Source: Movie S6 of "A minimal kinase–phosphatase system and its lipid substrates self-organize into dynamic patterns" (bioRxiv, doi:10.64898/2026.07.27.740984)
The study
The authors purify two Legionella pneumophila enzymes, the PI 3-kinase MavQ (makes PI3P from the lipid PI) and the PI 3-phosphatase SidP (removes that phosphate), and add them with ATP to artificial supported lipid bilayers on glass. There are no cells.

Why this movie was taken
It is a survey of protein concentrations. Confocal time-lapse; the orange signal is MavQ (25% of it mEGFP-tagged), so brighter means more MavQ at the membrane. SidP and lipids are not shown. The membrane starts as 95% DOPC, 5% PI, plus a trace of ATTO 647N PE. Each panel is a separate condition. Rows: 2, 5, 10, 20 and 50 nM MavQ. Columns: SidP-to-MavQ molar ratio, 1 to 800 fold; the 50 nM row has its own headings (20, 40, 80). White spaces are combinations not shown. In the matching figure, brightness is comparable only within a row. ATP was added just before imaging. The printed clock runs 0 to 180 min over 91 frames (about 2 min each). Scale bar 50 µm.

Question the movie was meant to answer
How does the amount and distribution of MavQ on the membrane over time depend on MavQ concentration and the SidP-to-MavQ ratio?

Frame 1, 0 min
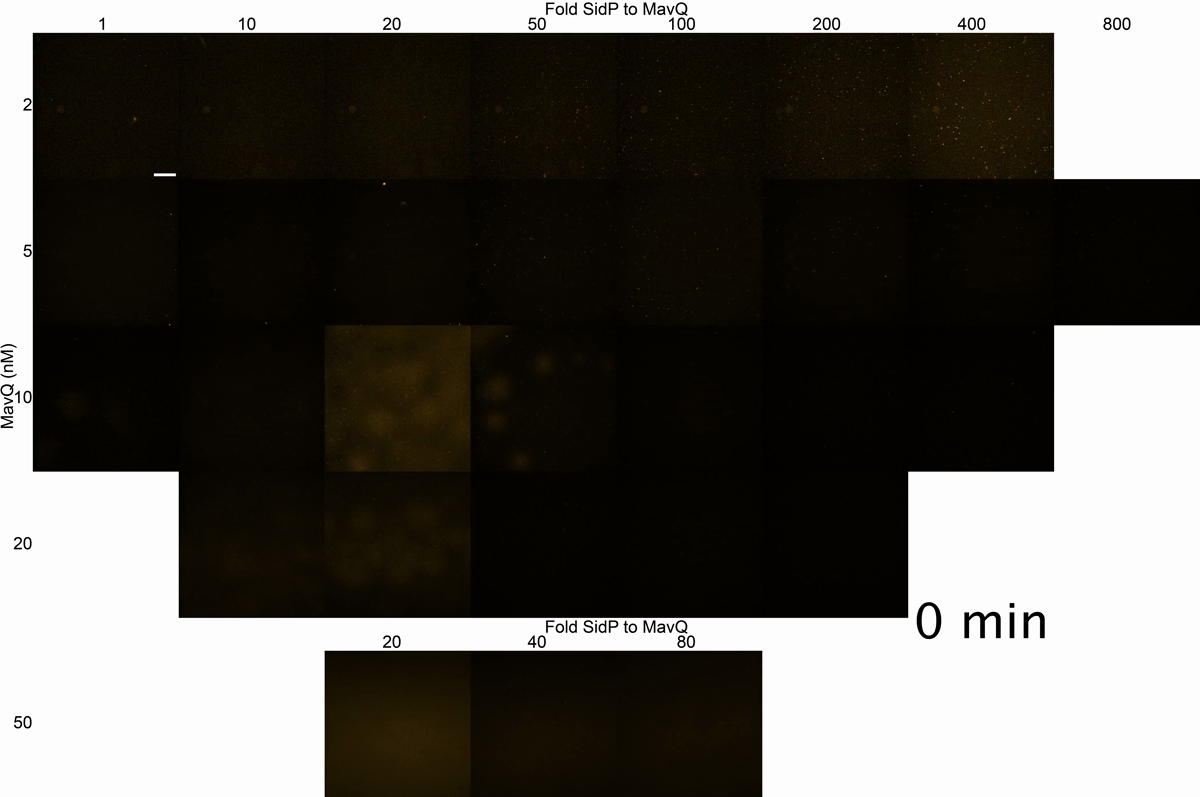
This is a two-enzyme lipid cycle rebuilt on a fluid bilayer. MavQ uses ATP to turn PI into PI3P, and SidP turns PI3P back into PI. Both work at the membrane surface and exchange with the solution above, while the lipids diffuse within the bilayer. Earlier work on this pair indicates that MavQ is recruited by its own product. A little PI3P would therefore attract more kinase and make more PI3P, with SidP as the opposing brake. Such a loop could stay off, switch fully on, or form patterns or waves. The grid tests which outcome each dose and ratio gives.

ATP has only just arrived, and most membranes hold little MavQ. The 10 nM, 20-fold membrane is an exception: it already carries MavQ throughout, with soft-edged richer patches. At 50-fold in that row, MavQ sits in a few separate round spots tens of micrometres wide, as if recruitment began at local sites. Fainter patches mark 20 nM, 20-fold, and one or two show at 10 nM, 1-fold. These membranes probably ignited before the first image. The 50 nM, 20-fold membrane has only a diffuse haze, which may include unbound protein. Pinpoint specks at 2 nM, densest at 400-fold, are probably small aggregates or protein stuck at bilayer defects.

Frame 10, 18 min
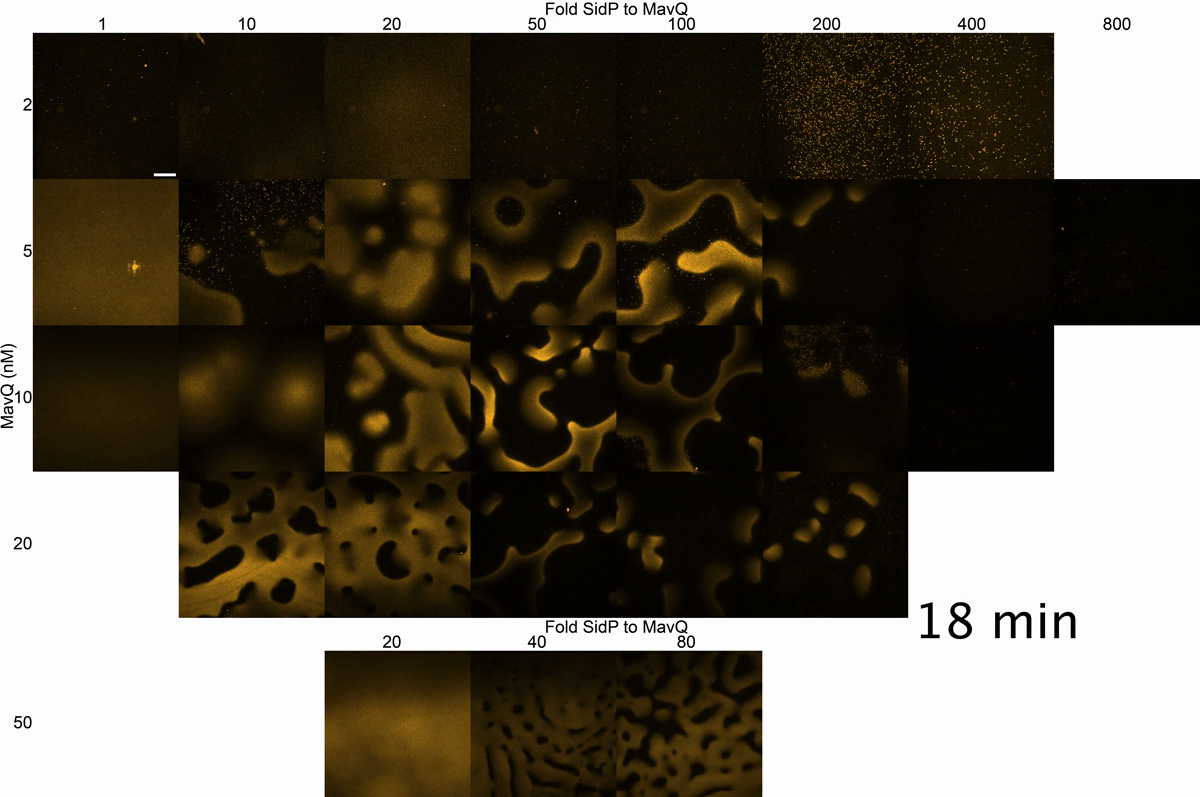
The two-enzyme loop has ignited across the middle of the grid, and it behaves as an activator with a delayed brake. In most membranes that pattern, MavQ first spreads as a soft haze, then is largely lost within a frame or two, and only afterward forms brighter, sharp-edged domains. At 10 nM, 20-fold, the early MavQ is gone by 4 min and returns by 12 min; at 10-fold it fills the field by 10 min, then at 12 min only a few spots remain. At 20 nM, 20-fold, the field empties to islands between 4 and 6 min, whereas at 5 nM, 10-fold this waits until 16-18 min. PI3P probably has to build up before SidP catches up; local PI depletion could also contribute. At 5 and 10 nM, 1-fold, MavQ rises evenly and skips the loss, which favours SidP as the brake.

The surviving patches then seed waves. At 10 nM, 50-fold, compact remnants become rings and crescents by 6 min, and their bands spread outward over cleared membrane. MavQ probably spreads as its PI3P recruits more kinase at the edge while SidP strips the lipid behind.

At 400-fold and above (5 and 10 nM) MavQ is still absent. At 50 nM, 40-fold, spiral bands break into a finer maze, while 20-fold fills in. The multiplying 2 nM specks at 200- and 400-fold argue against purely static debris.

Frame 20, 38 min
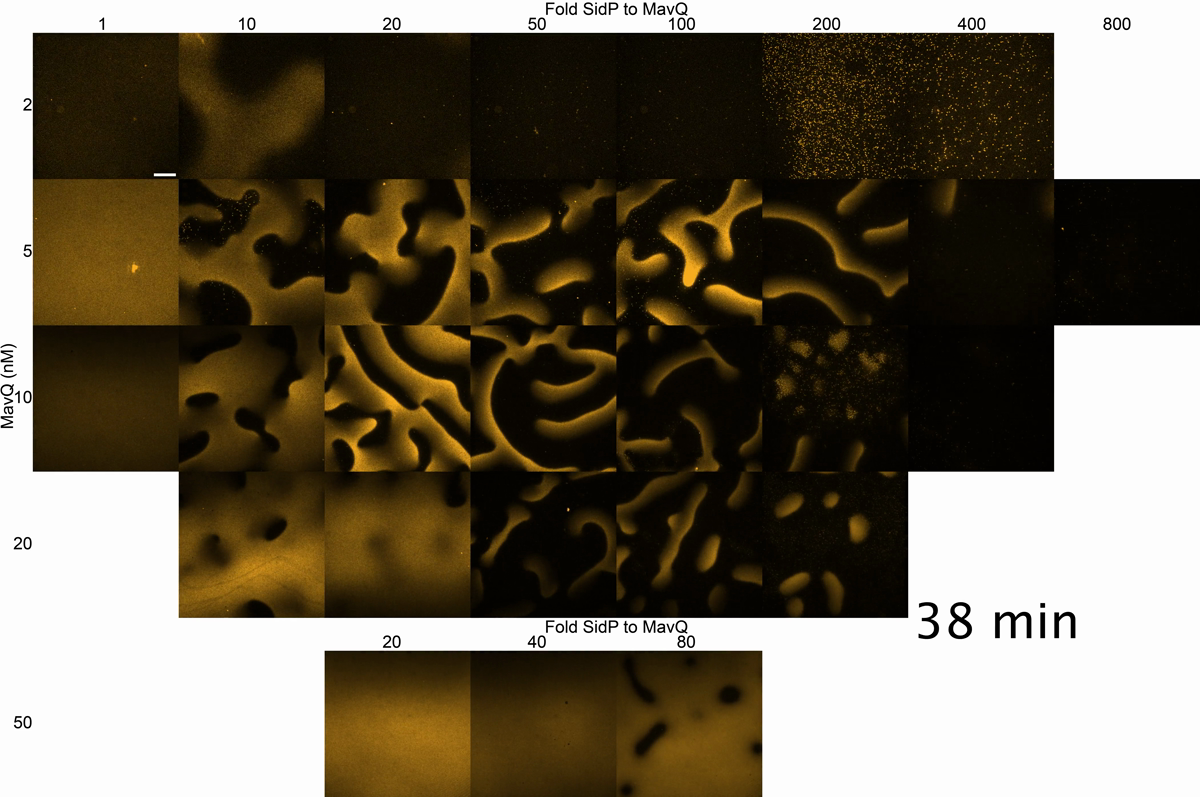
The enzyme pair is settling into three regimes, and patterning early on does not guarantee that it lasts. Where MavQ is plentiful and SidP relatively scarce, the kinase wins. At 50 nM, 40-fold, the maze dissolves into nearly even MavQ by about 28 min, and the cleared gaps shrink at 50 nM, 80-fold and at 20 nM, 10- and 20-fold. PI3P production there probably outpaces removal almost everywhere, which also argues against ATP running out.

At intermediate ratios the two activities coexist in space. At 10 nM, 50-fold, MavQ forms long arcs, sharp on one side and graded on the other; the main arc keeps advancing at about 5 µm/min, so this is still a travelling wave. At 10 nM, 10-fold, spots spread softly until their halos meet at 20 min, then sharp MavQ-free channels cut them apart by 22 min and break into separate holes by 38 min. Channels open the same way at 5 nM, 20-fold. SidP catching up or PI depletion could open those gaps.

Weaker-drive membranes run the same cycle late. At 2 nM, 20-fold, a haze fills the field and a front clears it between 20 and 24 min, a full pulse. At 2 nM, 10-fold, clearings cut into a field-wide haze from about 28 min, leaving a soft domain. Bands spread at 5 nM, 200-fold, and the first patch appears at 400-fold.

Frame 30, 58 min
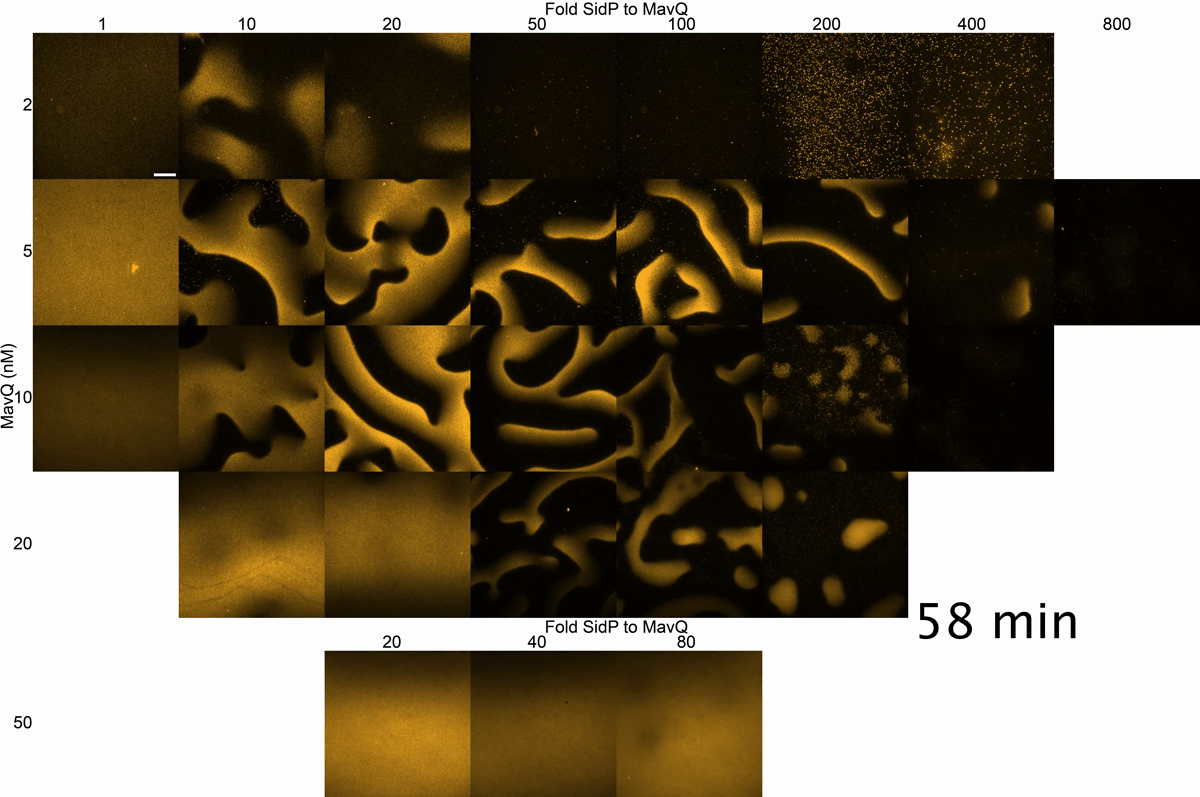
The loop is now resolving into opposite fates, and the kinase-dominated regime is expanding. The last MavQ-free gaps shrink and close at 50 nM, 80-fold, leaving only a faint dim spot, and the holes at 20 nM, 10- and 20-fold fill in. SidP in these gaps probably can no longer clear PI3P as fast as the surrounding MavQ-rich membrane supplies it. At 10 nM, 10-fold, however, gaps persist and change shape.

At intermediate ratios, the pattern coarsens without freezing. Side branches at 10 nM, 20-fold merge into fewer, broader bands, and bands at 5 nM, 100-fold join into a ring. Higher drive stays livelier: at 20 nM, 50-fold a hook opens into a wide arc, while bands at 10 nM, 100-fold break into short pieces and then form a new network. Continued local turnover of PI3P probably underlies this.

At 2 nM, 20-fold, MavQ that had just begun returning at the field edges grows inward, so the earlier clearing was not permanent shutdown. At 10-fold, its domain splits into soft patches from about 46 min.

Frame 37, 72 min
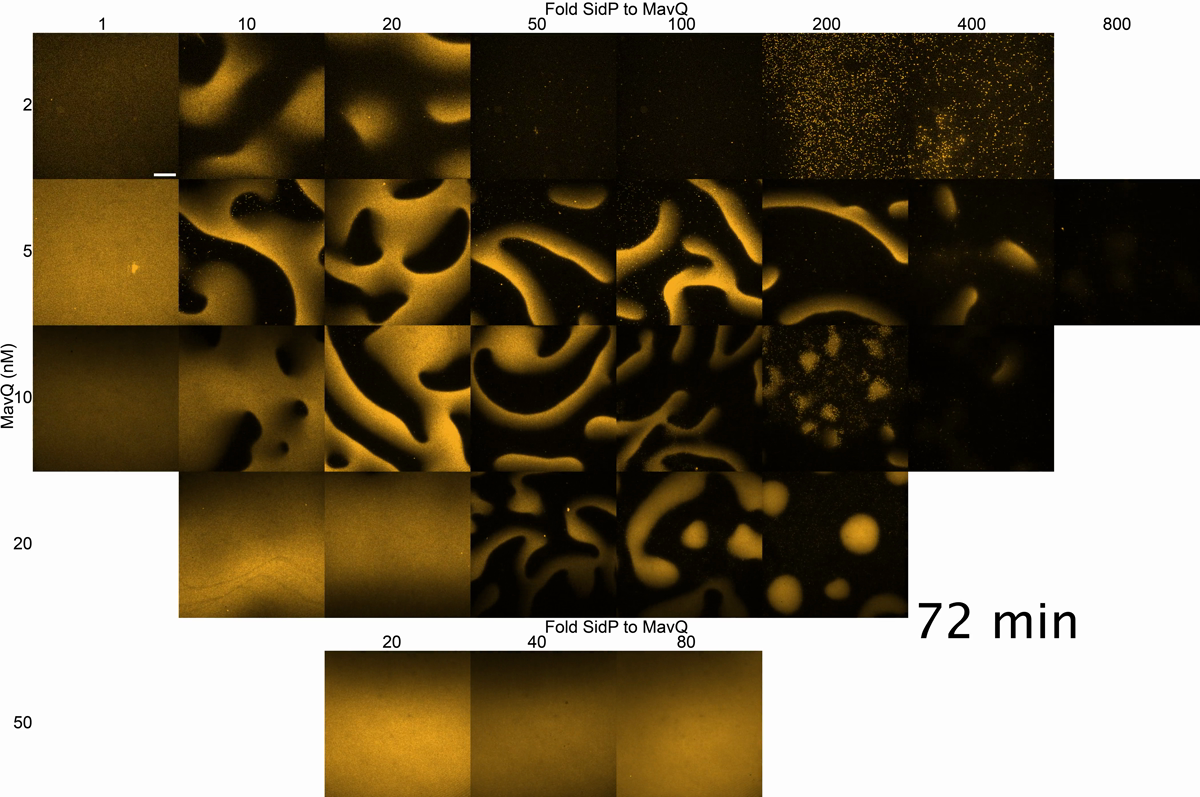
The same lipid cycle is now selecting different pattern geometries: MavQ spots where SidP dominates, bands at intermediate ratios, and MavQ-free holes where kinase dominates. At 20 nM, 200-fold, irregular MavQ patches round up into discs, and fragments at 100-fold do too. At 10 nM, 10-fold, the connected gaps break into separate, rounder holes. Projecting tips probably lose PI3P by diffusion into SidP-dominated membrane and retract, although MavQ self-association could also help smooth the edges.

Bands keep rearranging instead of simply coarsening. At 5 nM, 100-fold, the ring's hole shrinks, then opens as the ring breaks by about 70 min. At 10 nM, 50-fold, a branch detaches from the arc by 64 min and retracts while the arc's cleared interior widens.

At 5 nM, 400-fold, isolated MavQ patches travel, one by roughly 100 µm, probably by recruitment ahead and PI3P removal behind. A faint patch also appears at 10 nM, 400-fold, so strong SidP delayed ignition there without abolishing it. At 50 nM, 80-fold, the last dim spot is gone.

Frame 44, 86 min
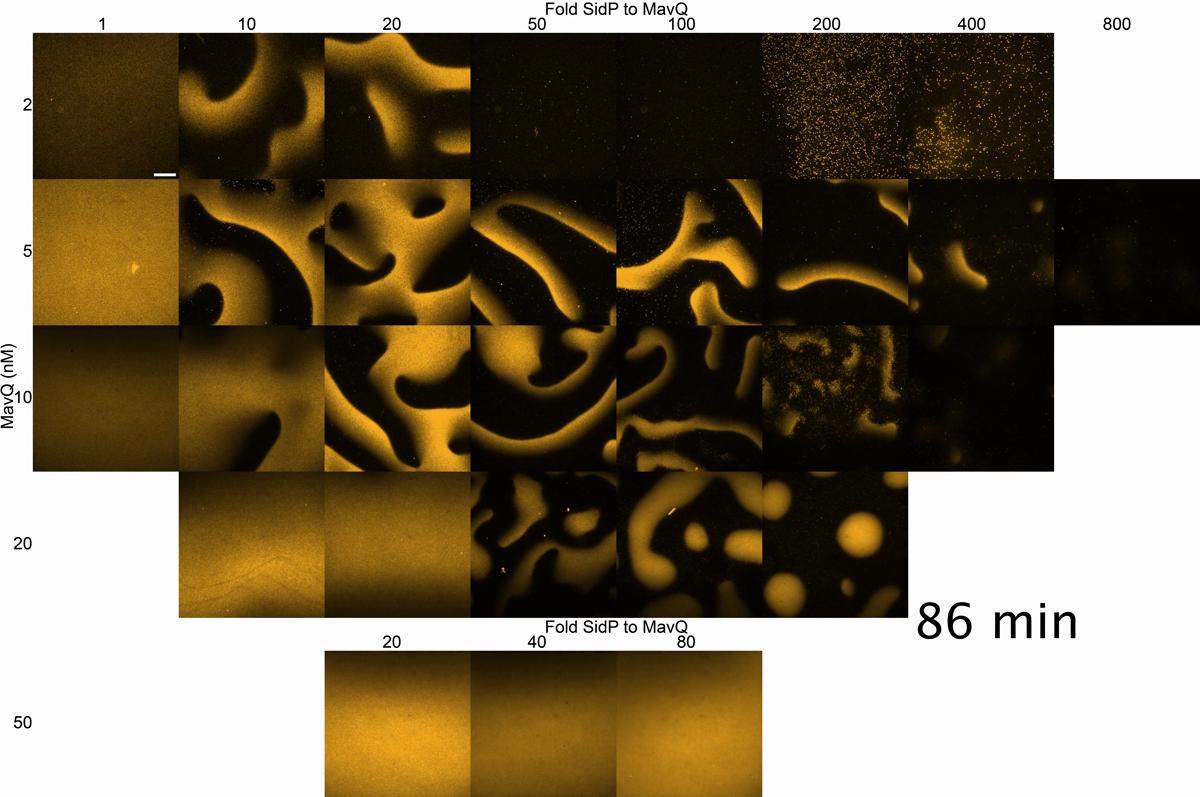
The enzyme loop now separates by dose: dilute enzymes sustain travelling MavQ domains, while concentrated ones hold domains nearly in place. At 5 nM, 400-fold, a MavQ patch crosses about 120 µm, and at 200-fold a whole band advances as the opposite band breaks and retreats. At 20 nM, 200-fold, by contrast, the central disc stays put and widens from about 78 to 89 µm while a small one shrinks. Recruitment probably slightly outpaces PI3P removal in large discs, whereas small discs lose proportionally more PI3P across their boundary.

Travelling bands still fuse and split: at 5 nM, 100-fold, branches join near 80 min, the gap between them closes, and the lower arch pinches off. The 2 nM, 10- and 20-fold patches sharpen into bands, so even weak recruitment can build fronts.

At 10 nM, 10-fold, most holes fill, favouring kinase. Excess SidP instead keeps patterns restless: at 10 nM, 200-fold, clusters become ragged fragments and a side band. At 400-fold, the patch stretches into a crescent, moves toward the field edge and is gone by about 82 min, while new faint patches light up elsewhere.

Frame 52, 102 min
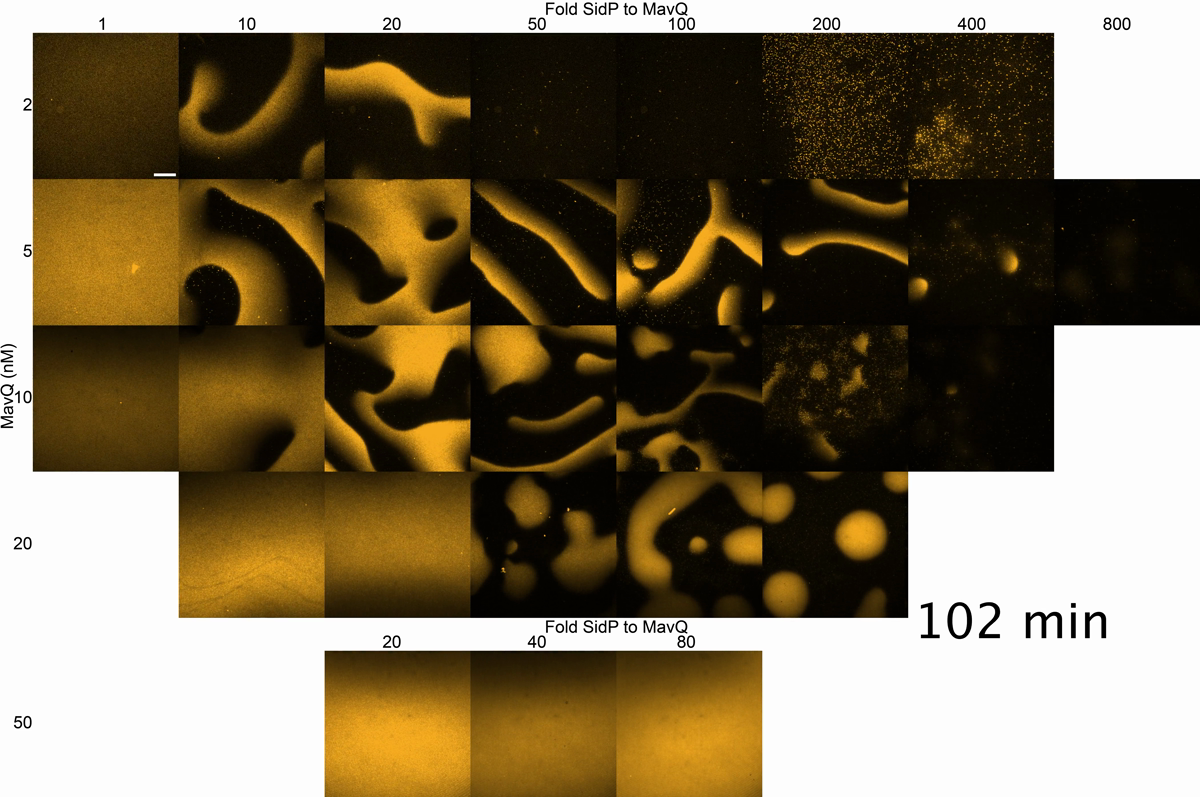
The lipid cycle is evidently still running, and so still fed by ATP, after more than 100 min, and the split by dose is sharpening. At 20 nM, MavQ domains now behave as if their edges carry a cost. The ragged 50-fold domains round into smooth lobes. The smallest disc loses over half its area at 100-fold and vanishes at 200-fold, where the central disc widens from about 89 to 101 µm. This supports the idea that small domains lose PI3P fastest across their boundaries.

At 5 nM, domains keep travelling. At 400-fold, a MavQ patch compacts as it crosses another 100 µm or so, and a second enters by 92 min and moves the same way, while the 200-fold band advances broadside. At 10 nM, 400-fold, small bright patches also appear and move, most lasting only minutes, so high SidP keeps domains mobile there too. Bands also break: the 5 nM, 50-fold hairpin opens at its bend by about 92 min, and at 10 nM, 50-fold, a tail pinches off its broad domain by about 100 min. SidP probably overtakes local PI3P supply at these thin necks.

Conversely, at 2 nM, 20-fold, a separate finger fuses with the neighbouring band, then shortens to a spur. Kinase-dominated 50 nM membranes stay filled.

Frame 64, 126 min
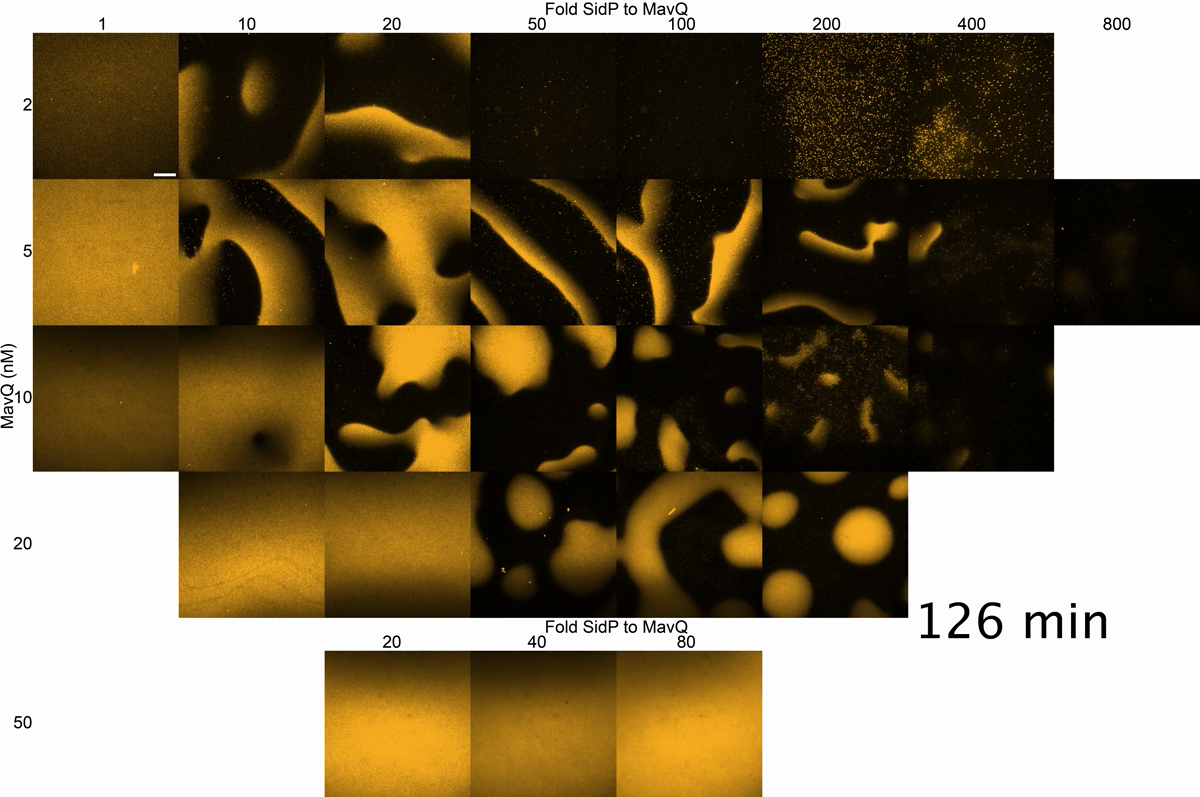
At 10 nM, the lipid cycle is shifting from bands to the compact domains seen earlier at 20 nM. At 20-fold, the neck joining two large MavQ domains thins and breaks by about 118 min. At 50-fold, a finger shortens into a small disc while the long band retreats to the field edge, and at 100-fold the network collapses into blobs. PI3P probably escapes fastest from necks and tips, where little MavQ-rich membrane resupplies it. The same logic fits the small disc lost at 20 nM, 100-fold, by about 108 min, while the large domains around it grow and join. At 10 nM, 10-fold, where kinase dominates, the last hole nearly closes.

Dilute membranes remain mobile, so ATP is evidently still available. At 5 nM, 400-fold, a MavQ patch travels nearly 200 µm and stretches as it reaches the edge. At 100-fold, a V-shaped band breaks at its vertex by about 122 min. At 2 nM, 10-fold, the hook's end pinches off as an oval, whereas at 20-fold the spur is absorbed. At 50 nM, the filled membranes stay even but still gain MavQ, by roughly a tenth at 40-fold and a sixth at 80-fold, so their amount has not yet reached steady state.

